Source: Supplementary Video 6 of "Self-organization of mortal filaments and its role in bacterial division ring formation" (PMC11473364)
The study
The authors model filaments that treadmill (grow at one end, shrink at the other) and compare the simulations with purified E. coli FtsZ on supported lipid bilayers and with FtsZ rings in living Bacillus subtilis.

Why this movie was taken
It is the low-turnover comparison for a wild-type FtsZ movie. It is a high-speed atomic force microscopy sequence of FtsZ L169R, a mutant with reduced GTPase activity and greatly inhibited depolymerization, reconstituted on a supported lipid bilayer. There are no cells. Single panel, no fluorescent marker; the cyan scale is not explained, but in AFM brighter usually means higher above the surface. Scale bar 500 nm (field about 1.5 µm). The printed clock runs from 00:00 to 17:06 min, although the supplement says about 13 min; with about 381 distinct frames this is roughly 2.7 s per frame (calculated, not stated).

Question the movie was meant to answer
How do the surface coverage and the orientation of the mutant filaments relative to each other change, if at all, over time?

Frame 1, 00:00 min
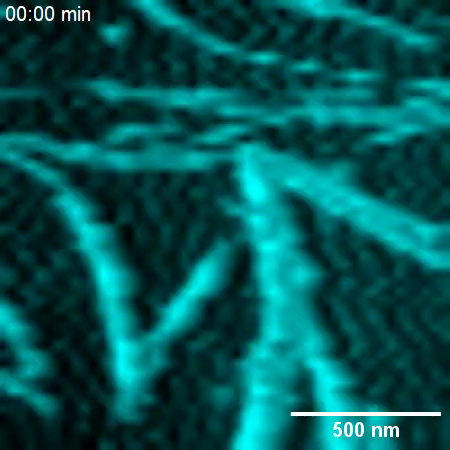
The system is a purified version of the bacterial division scaffold. FtsZ, a tubulin relative, binds GTP and polymerizes head to tail into polar protofilaments that attach to the membrane, in cells through adaptors such as FtsA or ZipA. GTP hydrolysis at subunit interfaces loosens the polymer, so wild-type filaments gain subunits at one end and lose them at the other. They treadmill although each subunit stays put. In other work L169R turned over and hydrolysed GTP two to three times more slowly, and its filaments were straighter, stiffer and longer (PMC10709145). The experiment asks whether filaments can still fill the membrane and reorient relative to one another when turnover is this slow.

At the start, the mutant has already assembled, but it leaves more than half of the bilayer bare. Many filaments lie side by side in bands tens of nanometres to more than 100 nm across, far wider than a single protofilament (about 5 nm), even allowing for tip broadening. Stronger lateral association probably contributes, since L169R pairs in solution (PMC5508204), although earlier AFM work found its contacts on membranes transient (PMC10709145). Bands fork and meet at sharp angles: one set runs nearly parallel across the upper membrane, while thicker bundles cross the lower part steeply, so order is local, not shared. The thin, broken strands may be short or loosely held filaments. One frame cannot show polarity or turnover.

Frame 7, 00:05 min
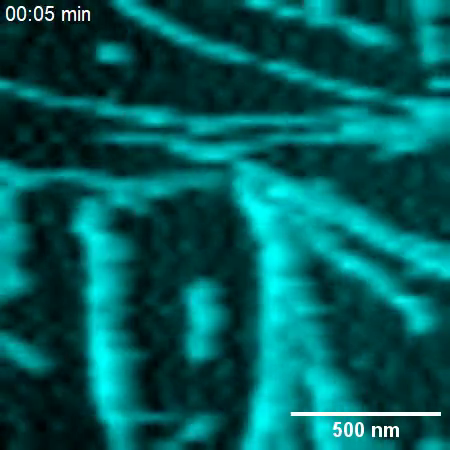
The mutant filaments are rearranging within seconds, mostly by moving and separating rather than by turnover. The slanted side branch, over 400 nm long, leaves the left bundle in under two seconds. Even wild-type treadmilling, typically tens of nanometres per second in reconstitutions, could not remove it that fast, so it probably detached, swivelled or broke. A shorter piece now stands free between the bundles, though I cannot prove it is the same polymer. The left bundle also loses its curved upper connection and straightens to lie more nearly parallel to the central one.

Thick bundles hold better: the central one and its fork persist, probably because many lateral contacts and membrane anchors share the load. At their margins, filaments peel apart, and the right-hand branch splits into two strands. The broken upper strand now looks nearly continuous, favouring loosely held filaments, blurred by motion during scanning, over truly short ones. Much of the membrane stays bare, with no clear gain in coverage, and tip forces may contribute to the motion.

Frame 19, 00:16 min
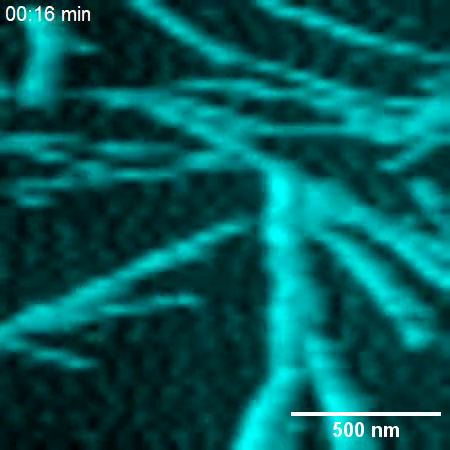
The mutant filaments keep reorganizing by swinging, joining and fraying, and the parallel alignment of the left and central bundles noted earlier proves temporary. The free piece between them shrinks beside the left bundle and disappears, perhaps by joining it. The left bundle then leans and, between 00:09 and 00:10, is lost as an upright bundle. A slanted one takes its place, reaching toward the top of the central bundle. Hundreds of nanometres change in about a second, so the bundle probably swivelled or detached as a unit, though a different polymer may have landed there. By 00:16 it has frayed into thinner strands spreading from one end, and the bands above it have also split.

The central bundle and its lower fork stay put, acting as a hub, probably because it has the most lateral contacts and anchors. A short, thick bundle appears abruptly at upper left, too fast for growth, so it likely drifted in or bound from solution. Coverage shows no clear net gain.

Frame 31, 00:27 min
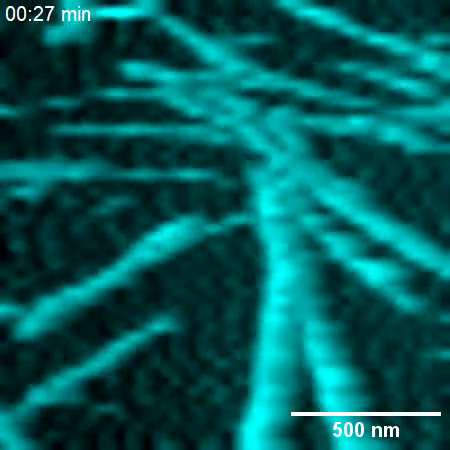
The mutant filaments are zipping and unzipping: lateral contacts form and break within seconds while the main bundles survive. The upper bands merge into a nearly continuous band by 00:21, then separate again into several strands by 00:27. The slanted left bundle also persists, but its tip touches the central bundle only intermittently. At 00:25 it opens into two arms, one hooked back. By 00:27 its thickened end is joined to the central bundle only by a thin strand, perhaps a few filaments bridging the gap. A roughly parallel strand now lies below it, probably swung in or newly landed.

The short upper-left bundle is mostly gone by 00:19, too quickly for this slow depolymerizer, so it was probably weakly anchored and slid or lifted away. The central bundle holds, but its fork is less fixed than I said: the left leg swings straighter. Bare membrane remains extensive, so neighbours realign locally without a clear gain in coverage or shared order.

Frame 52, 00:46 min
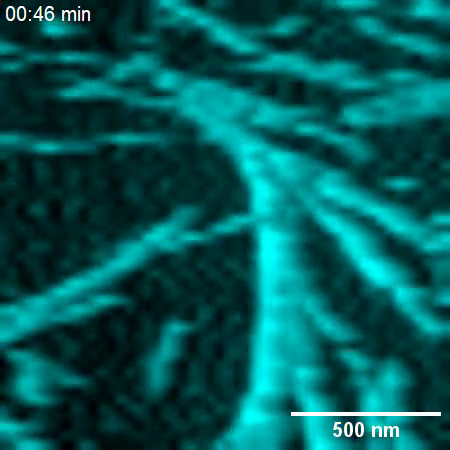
The mutant filaments keep regrouping, and one branch lengthens and then shortens within seconds. The shorter branch right of the central bundle keeps a free, swinging tip until about 00:36. The tip then advances unevenly, roughly 130 nm by 00:39 and 300 nm by 00:43, with a thin newer end, and by 00:46 it has drawn back about 200 nm. A reversal that fast suggests that a thin filament slid along, joined or left the tip. Growth followed by sudden shrinkage is also possible, since individual L169R filaments have been reported to grow at both ends and occasionally shrink abruptly (PMC10709145).

On the left, the strand beneath the slanted bundle swings up beside it by 00:30, and the thin bridge becomes a continuous taper into the central bundle from 00:36 to 00:43, supporting a link of few filaments. By 00:46 the tip has split again.

The central bundle now bends smoothly into the upper-left bands, while its right fork frays into several strands. Bare gaps remain wide, so coverage still shows no clear net gain.

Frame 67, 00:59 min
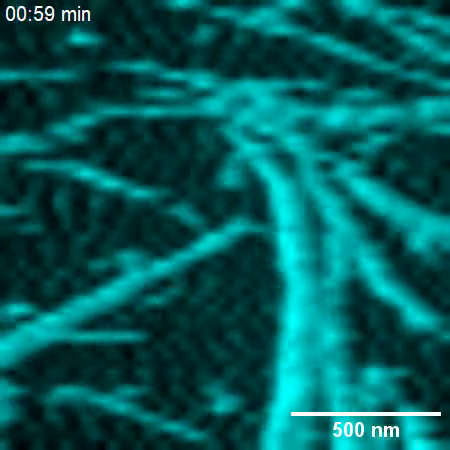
The mutant filaments are redistributing their lateral contacts, zipping together along the lower central bundle while separating at its top. The lower right leg alternately frays and closes, then by 00:59 lies almost parallel to the main trunk. Above it, dark gaps open between the trunk and the right-hand branches, and the junction with the upper bands becomes a fan of strands. The slanted left bundle splits and recloses at its tip, again meeting the trunk through a thin end. This reversibility suggests many weak side contacts, while the trunk's persistence fits low turnover.

The right-hand branch keeps changing length without net growth: its free tip draws back further by 00:50, advances again by 00:54 and is still inside the field at 00:59. Filaments probably slide along it or join and leave its end.

Two thin strands, each over 500 nm long, cross formerly bare membrane on the left by 00:59. They are absent at 00:55, and the unusually dark scan at 00:57 could have hidden them, so they appeared within about four seconds, probably landing or settling from looser filaments. That is a local addition, not yet a sustained coverage gain.

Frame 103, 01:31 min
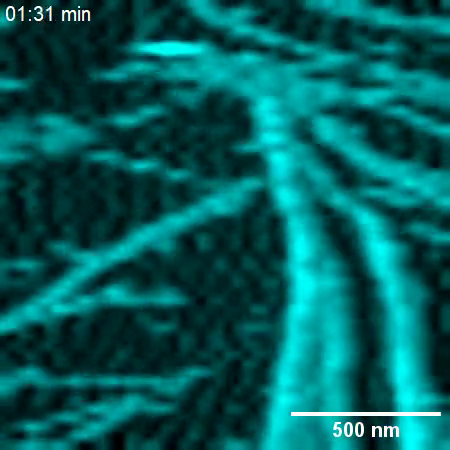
The mutant filaments are now building a second long bundle by joining pieces that already exist, and it comes to lie nearly parallel to the trunk. The right-hand branch first runs out sideways, with a shorter arm curving down beneath it at 01:10. By 01:15 a branch bends down to meet a thick bundle at the lower right. Their junction is stepped at 01:21 and frayed at 01:26, but continuous by 01:31. The pieces probably overlapped and zipped side by side, or annealed end to end; slow disassembly would help preserve such a join. Growth alone would not readily explain the offset.

The trunk's right leg also splays by 01:04, then swings back nearly parallel by 01:26, so alignment improves locally here.

The slanted left bundle frays into strands by 01:21 and re-compacts thinner, touching the trunk again. Of the two thin strands added earlier, the upper one breaks up, while several now occupy the lower left. Coverage rises locally at the lower right, but wide bare gaps remain.

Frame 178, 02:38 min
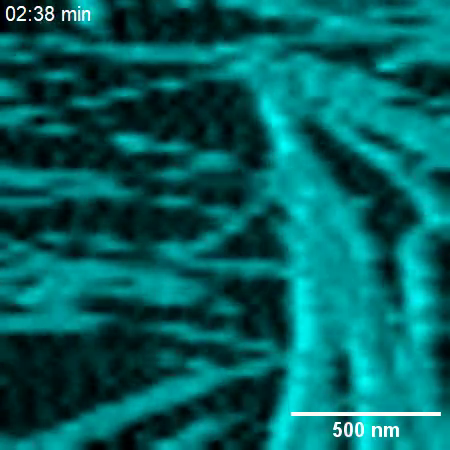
The mutant filaments are now packing side by side into a broad sheet, and coverage shows its first clearly sustained gain, from about 40% to nearly 50% of the membrane. The second long bundle does not keep the join I described: by 01:42 its upper end leans against the trunk, and a separate branch runs outward above it. From 02:06 to 02:27 the gaps between trunk and neighbours fill from the top down, leaving a band about 250 nm wide. Its middle is dimmer than its left edge, suggesting a lower layer beside a thicker bundle. Zipping of existing strands probably contributes, with added filaments possible. By 02:38 another bundle stands to the right, meeting the outer branch at a sharp kink, probably a contact between separate pieces.

The slanted left bundle frays into a loose band that has lost most of its contact with the trunk by 01:55, and by 02:00 only scattered strands follow its course. Many thin strands then occupy the left membrane, although scanning may streak mobile ones. A new slanted bundle thickens below and reaches the trunk by 02:38. Alignment improves within the sheet, while left-hand filaments still meet it steeply.

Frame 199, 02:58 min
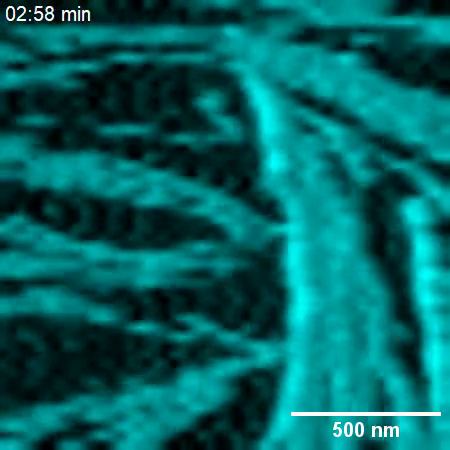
The mutant filaments on the left are condensing from loose, mobile strands into a few steadier bundles. The short streaks of 02:38 give way by 02:45 to one continuous strand bending down toward the trunk. Neighbouring strands gather along it, and by 02:58 they form a curved bundle roughly 100 nm wide, touching the trunk through a thin tip. Zipping of existing filaments probably explains most of this: bare membrane opens around the bundle as it thickens, and bundled filaments hold still enough to be traced. Binding from solution could also contribute.

The lower slanted bundle instead loosens into a broader, frayed band. At the trunk's top, a strand bows out over nearly 400 nm at 02:52 while still attached above and below, and it is no longer separate by 02:56. The trunk's margin probably unzips locally there, with thermal motion or the tip pushing the strand aside. Built-in curvature is a weaker explanation, since L169R filaments were reported to be straight at all densities (PMC10709145).

The sheet persists, supporting a lasting local coverage gain, and about half the membrane is now covered. The right bundle stands free and nearly parallel to the sheet at 02:45, touches the outer branch again around 02:52, and is free by 02:58. Left-hand bundles still meet the trunk steeply.

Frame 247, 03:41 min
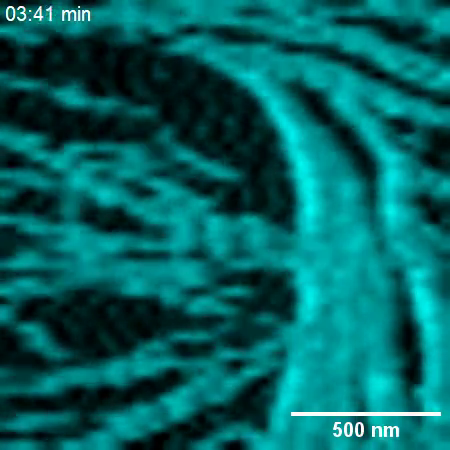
The mutant filaments are aligning into nested arcs on the right, as bundles bend together and exchange partners. The trunk's upper end, which met the upper bands at a sharp corner, curves over progressively, and by 03:41 it sweeps into them as a smooth arc. The right bundle keeps a blunt upper end until 03:34. By 03:36 a strand from the broad upper-right band reaches it, and by 03:41 that band has split into several and the joined strands run beside the trunk across a narrow gap. A join within about two seconds is probably existing filaments swinging in and overlapping or annealing, since growth would be far too slow to build it.

The steadier left-hand bundles I described do not last: the curved one straightens, converges with its neighbour on the trunk by 03:19, then frays into a crossing mesh. This fills part of the gap between them, but bare membrane widens above, so net coverage barely changes. Left-hand filaments still meet the trunk steeply, so the arcs now bend around filaments that run straight into them.

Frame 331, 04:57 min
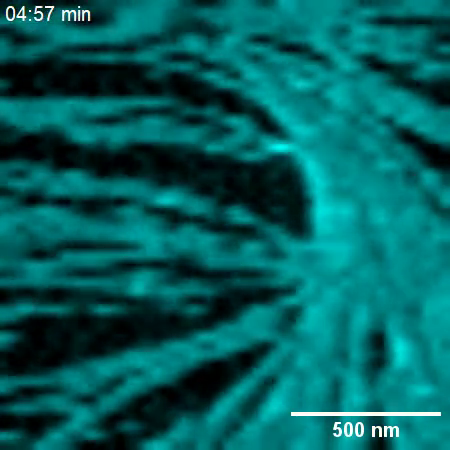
The mutant filaments on the right are packing from nested arcs into one broad sheet, raising total coverage by almost a tenth to nearly two thirds. The gap between trunk and right bundle closes first at mid-height, by about 03:50, and its upper part follows by 04:01, while slits persist lower down. The sheet then widens, and by 04:57 it spans over 400 nm at mid-height, reaching the field edge. Zipping brings neighbours together, but filling this much bare membrane probably also needs filaments arriving from solution or from outside the field; slow disassembly would let them accumulate.

On the left, the crossing mesh sorts into more parallel strands. Its upper group gathers into a wedge by 04:06, frays away from the trunk at 04:19, and reconnects by 04:44. Below, bundles fan from a shared contact region on the trunk, with angles changing gradually between neighbours.

Together the two sides make a comet-like pattern, with arcs wrapped around the ends of filaments that run straight into them. In aligned filaments this is a +1/2 nematic defect, a point where neighbours cannot all be parallel. Local alignment is therefore improving around a mismatch rather than toward one direction, and wide bare gaps persist on the left.

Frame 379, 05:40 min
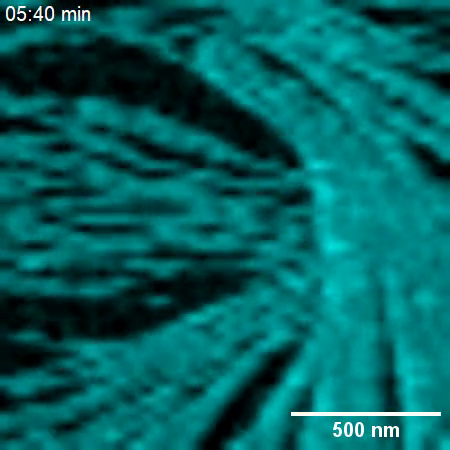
The mutant filaments on the left are merging separate bundles into a broad, loosely packed mesh, while the right-hand sheet mostly holds its ground. The upper wedge loosens and spreads downward, and by 05:11 its strands have filled most of the bare gap beneath it. A wider arc of bare membrane opens above, so much of this is probably redistribution of existing filaments, although landing from solution may add some. The mesh keeps changing its fine pattern, suggesting weakly held strands, with scanning perhaps streaking the mobile ones.

Below, the fan's separate bundles pack into a wider band of near-parallel strands by 05:40, probably through lateral zipping. Upper strands now slope down toward the trunk, middle ones meet it almost at right angles and lower ones slope up, so neighbours align without sharing one direction, and the comet-like mismatch stays where it was.

The sheet's coverage gain persists despite narrow slits opening between aligned strands, a sign of continued local unzipping. Its trunk edge remains a distinct ridge against the bare arc.

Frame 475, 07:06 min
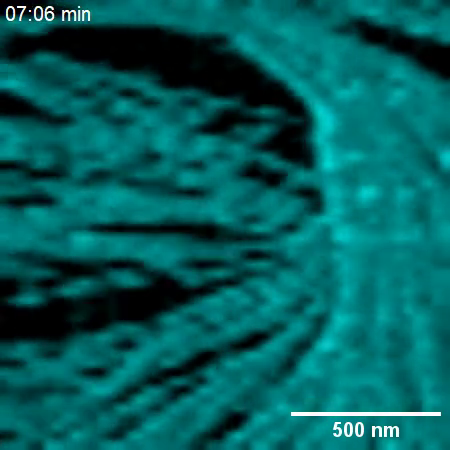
The mutant filaments on the right are closing the last gaps in their sheet, so local coverage rises while the left side mostly rearranges. The slits between aligned strands, lower and upper, largely disappear by 06:23, leaving one elongated opening near the upper right edge. Zipping plus added filaments probably seals them, and slow disassembly would help keep them shut. Small raised spots on the sheet could be filaments or aggregates resting on a crowded layer, though the frames cannot identify them.

The sheet's inner edge bends into a rounder arc, and the mesh extends upward beneath it. Strands entering the bare crescent between them at 06:09 and 06:23 do not stay, suggesting weak anchoring or few neighbours to hold them. By 07:06 the mesh itself frays near the trunk.

Below, the fan splits into finger-like bundles, most clearly at 06:52, then partly recloses. Its lowest strands now curve into the trunk nearly tangentially, improving alignment there, while middle strands still meet it steeply.

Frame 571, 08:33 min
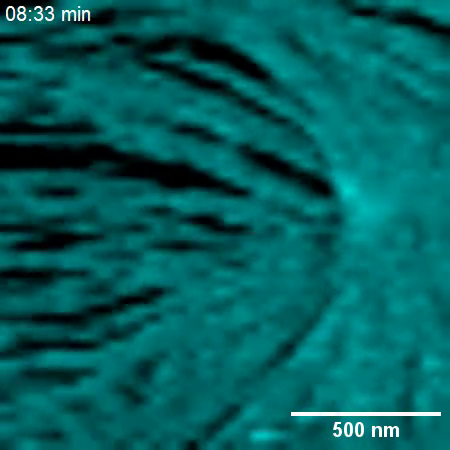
The mutant filaments on the left are now packing into a nearly continuous, curved array, so coverage clearly rises there too, to about four fifths of the field. Strands separate from the mesh's upper margin by 07:21 and span the bare crescent by 07:35. Unlike the earlier entrants, this group lasts: it thickens into bands, and by 08:33 only narrow slits remain beneath the sheet. The wedge of bare membrane below the mesh also breaks into thin slits by 08:04, and the fan's fingers close up. Zipping explains the alignment, but with openings shrinking above and below, added filaments are probably needed too, retained by slow disassembly and more neighbours to bind.

Orientation improves with packing, but around a fixed mismatch. The crossing mesh becomes strands that follow their neighbours, with upper ones curving down and lower ones curving up into the trunk, whose edge blends into them. Middle strands still meet it steeply, which completes the comet shape of a +1/2 nematic defect. A raised spot sits at its head, perhaps where filament ends crowd or overlap. A long gap reopens on the left by 08:33, so lateral contacts remain reversible.

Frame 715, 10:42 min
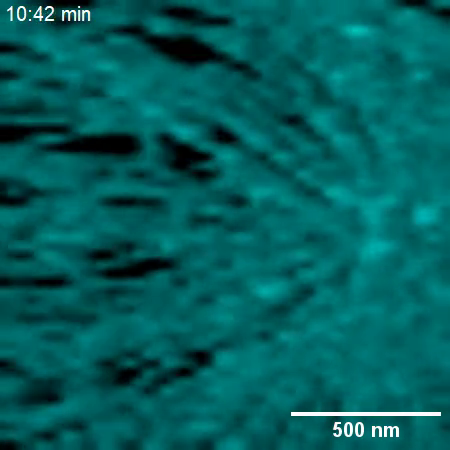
The mutant filaments are sealing the remaining large openings, so coverage keeps rising, but more slowly and with reversals. The long gap on the left first widens, to about 0.1 square micrometres from 09:00 to 09:37. Small patches appear inside it from 09:09, but the early ones do not stay. A strand crosses it by 09:59, and by 10:42 it is reduced to separate pockets divided by an upright bridge, the largest under a fifth of its former area. Bridging filaments probably give neighbours an edge to bind, while slow disassembly preserves the fill. The bare crescent merges into one slit by 09:16, splits into finer ones by 09:37 and mostly closes, leaving a short opening near the top. A gap that opens at the lower edge of the right-hand sheet by 09:59 also closes by 10:42, so even the packed sheet can still part and reseal.

The trunk's lower edge fades into the array, leaving a fan whose strands converge on the raised central region from above, the left and below. The comet-like defect therefore survives as the layer fills around it. Neighbours are well aligned, but several directions persist, probably because crowding now limits large swings and few filaments disassemble to make room.

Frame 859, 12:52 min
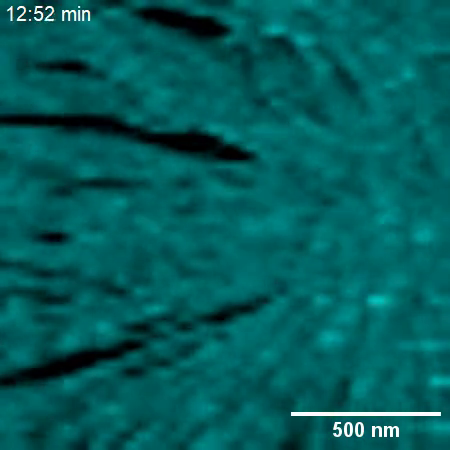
The mutant filaments have nearly covered the membrane: coverage still rises, from about 90% to 95%, but slowly, while the remaining bare space is redistributed. On the left, the scattered pockets of 10:42 mostly close by 12:09. Longer openings then appear along the strands: two parallel slits at the lower left by 12:30, which become one main slit with a frayed side by 12:52, and a continuous slit over 800 nm long above the middle strands. Neighbouring strands probably zip more tightly within each group, pulling bare space together at the borders between groups, since no whole bundle visibly leaves.

The crescent closure I reported was temporary: it reopens into a long arc by 11:04, then shrinks to a short opening by 12:52. Packed filaments can therefore still part and reseal despite low turnover.

The overall spread of directions is about the same as at 08:33, supporting crowding as a limit on swinging. Middle strands lie more nearly parallel, while the lower-right ones fan steeply. The convergence point of the comet-like defect stays within a couple of hundred nanometres of its earlier place. The raised spot on it flickers from scan to scan but returns there, so crowded or overlapping filament ends probably remain.

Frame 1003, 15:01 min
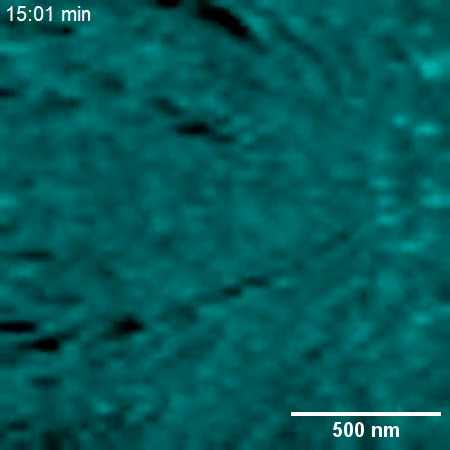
The mutant filaments are closing their last long gaps, and they seal them in segments, so coverage edges higher, to above 95%. The slit above the middle strands narrows by 13:13, is bridged into two pieces by 13:35, and is down to small pockets by 15:01. The lower slit first consolidates and widens, as its frayed side closes, then breaks up mainly after 14:40. No comparable opening replaces them, so added filaments, or slight loosening of packed neighbours, probably fill the space, though bare patches could also have moved out of view. Slow disassembly would let each bridge persist.

The lower slit leaves a thin seam running toward the right, probably a border between two filament groups. Fan strands below it run closer to its direction in places, so orientation may still adjust locally, but the array keeps its curved, converging form. The upper arc opens and shrinks again, showing that contacts remain reversible. Raised spots gather at the right, around the point where the strands converge, perhaps where filaments overlap on the crowded layer.

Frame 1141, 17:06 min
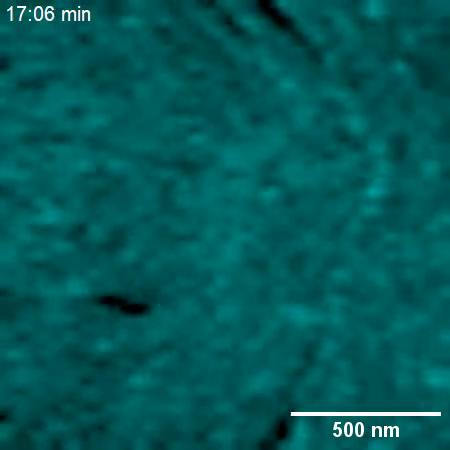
The mutant filaments end as a nearly closed, densely packed layer in which coverage, about 98%, has little room left to rise and bare space mostly shifts between group borders. The last pockets of the upper slit seal by 15:43. The lower slit is still reversible: its pieces rejoin into an opening about 500 nm long by 16:04, then it closes again after 16:24, leaving one gap under 200 nm. The seam beyond it also fades, so the two filament groups have probably zipped together. At the top, the arc splits into two slits separated by a strand and narrows, while a small opening at the lower edge comes and goes.

Across the movie, coverage rises from sparse bundles to almost full, and steeply crossing bundles give way to locally aligned, curved arrays. Zipping, swinging and crowding, with newly added filaments retained by slow disassembly, probably explain this. In any one scan tight packing hides individual filaments. Taken together, though, the last minute of scans still shows strands converging on a raised point from above, the left and below. The comet-like defect seen since about 04:00 therefore never dissolves here.

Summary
FtsZ assembles into polar filaments that wild-type protein remodels by treadmilling. L169R hydrolyses GTP and turns over more slowly, so here remodelling came mainly from movement, lateral contacts and probably newly added filaments.

At 00:00 the mutant formed sparse bundles crossing at steep angles, with wide bare membrane between them. During the first two minutes, bundles swung, frayed, zipped and joined within seconds, often too fast for subunit turnover, while a central trunk persisted. Coverage stayed flat for about a minute, then rose lastingly by 02:06–02:38, as neighbours packed into a sheet beside the trunk. Right-hand bundles bent into nested arcs by 03:41 and formed a sheet over 400 nm wide by 04:57.

The left side lagged, as loose strands became bundles, then a mesh, and a nearly continuous curved array by 08:33. The two sides met in a comet-like mismatch, a +1/2 nematic defect, which was clear from about 04:00 and remained at the end. Later, gaps closed, reopened and resealed, mostly along borders between filament groups. By 17:06 the layer was almost closed. Slow disassembly probably helped retain added filaments, but individual subunits and binding events were not resolved.

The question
Coverage rises strongly. It was roughly 35–45% at 00:00 (the range depends on the height cut-off, and tip broadening inflates it), 50–60% at 02:58, 60–70% at 04:57, about 80% at 08:33, 92–95% at 12:52 and 98–99% at 17:06.

Orientation changes early and then stalls. Filaments within bundles were already roughly parallel at the start. What changed was the angle between groups: steep crossings gave way to nested arcs and gradually turning neighbours by 08:33. After that the overall spread of directions hardly changed, although the membrane kept filling, and no single common direction emerged. The defect stayed in the same region for about 13 minutes. Single late scans hide the filaments, but the last minute of scans combined still shows them converging on it.

The companion wild-type movie (Supplementary Video 5) also starts sparse, but by 10–13 minutes its filaments run mainly along one diagonal direction with no such defect, while gaps remain. That fits the authors' view that low turnover keeps defects from dissolving. It is one field each, however, and wild-type defects were also found to move little and usually outlast the observation (PMC10709145), so this pair of movies alone cannot prove the cause.

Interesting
1. From about 04:00, arcs wrap around strands arriving from the left in the comet pattern of a +1/2 defect, and it is still there at 17:06. The early trunk may have set it up by blocking left-hand filaments, with crowding and slow disassembly then holding it. Built-in curvature is a weaker explanation, since L169R filaments were reported to be straight (PMC10709145). Confident in the pattern, not the cause. Follow defects in replicate fields, and restore turnover late in the experiment to see whether they dissolve.

2. Packed filaments still part and reseal: the upper arc reopens by 11:04 and the lower slit by 16:04. Side contacts may remain reversible despite low turnover, in line with the transient contacts reported for this mutant (PMC10709145). Confident that gaps reopen; the mechanism is uncertain, and tip forces may contribute. Vary salt or tip force, and wash out free FtsZ to separate rearrangement from new binding.

3. A raised spot keeps returning to the head of the defect from about 08:33 to 17:06. Filaments that cannot lie parallel there may overlap or climb over one another. Moderately confident that the spot recurs, not in what it is. Its true height cannot be read, because overall brightness stays nearly constant from scan to scan while the membrane fills, so the scale was probably reset for each scan. Calibrated heights and sparse labelled filaments would test this.

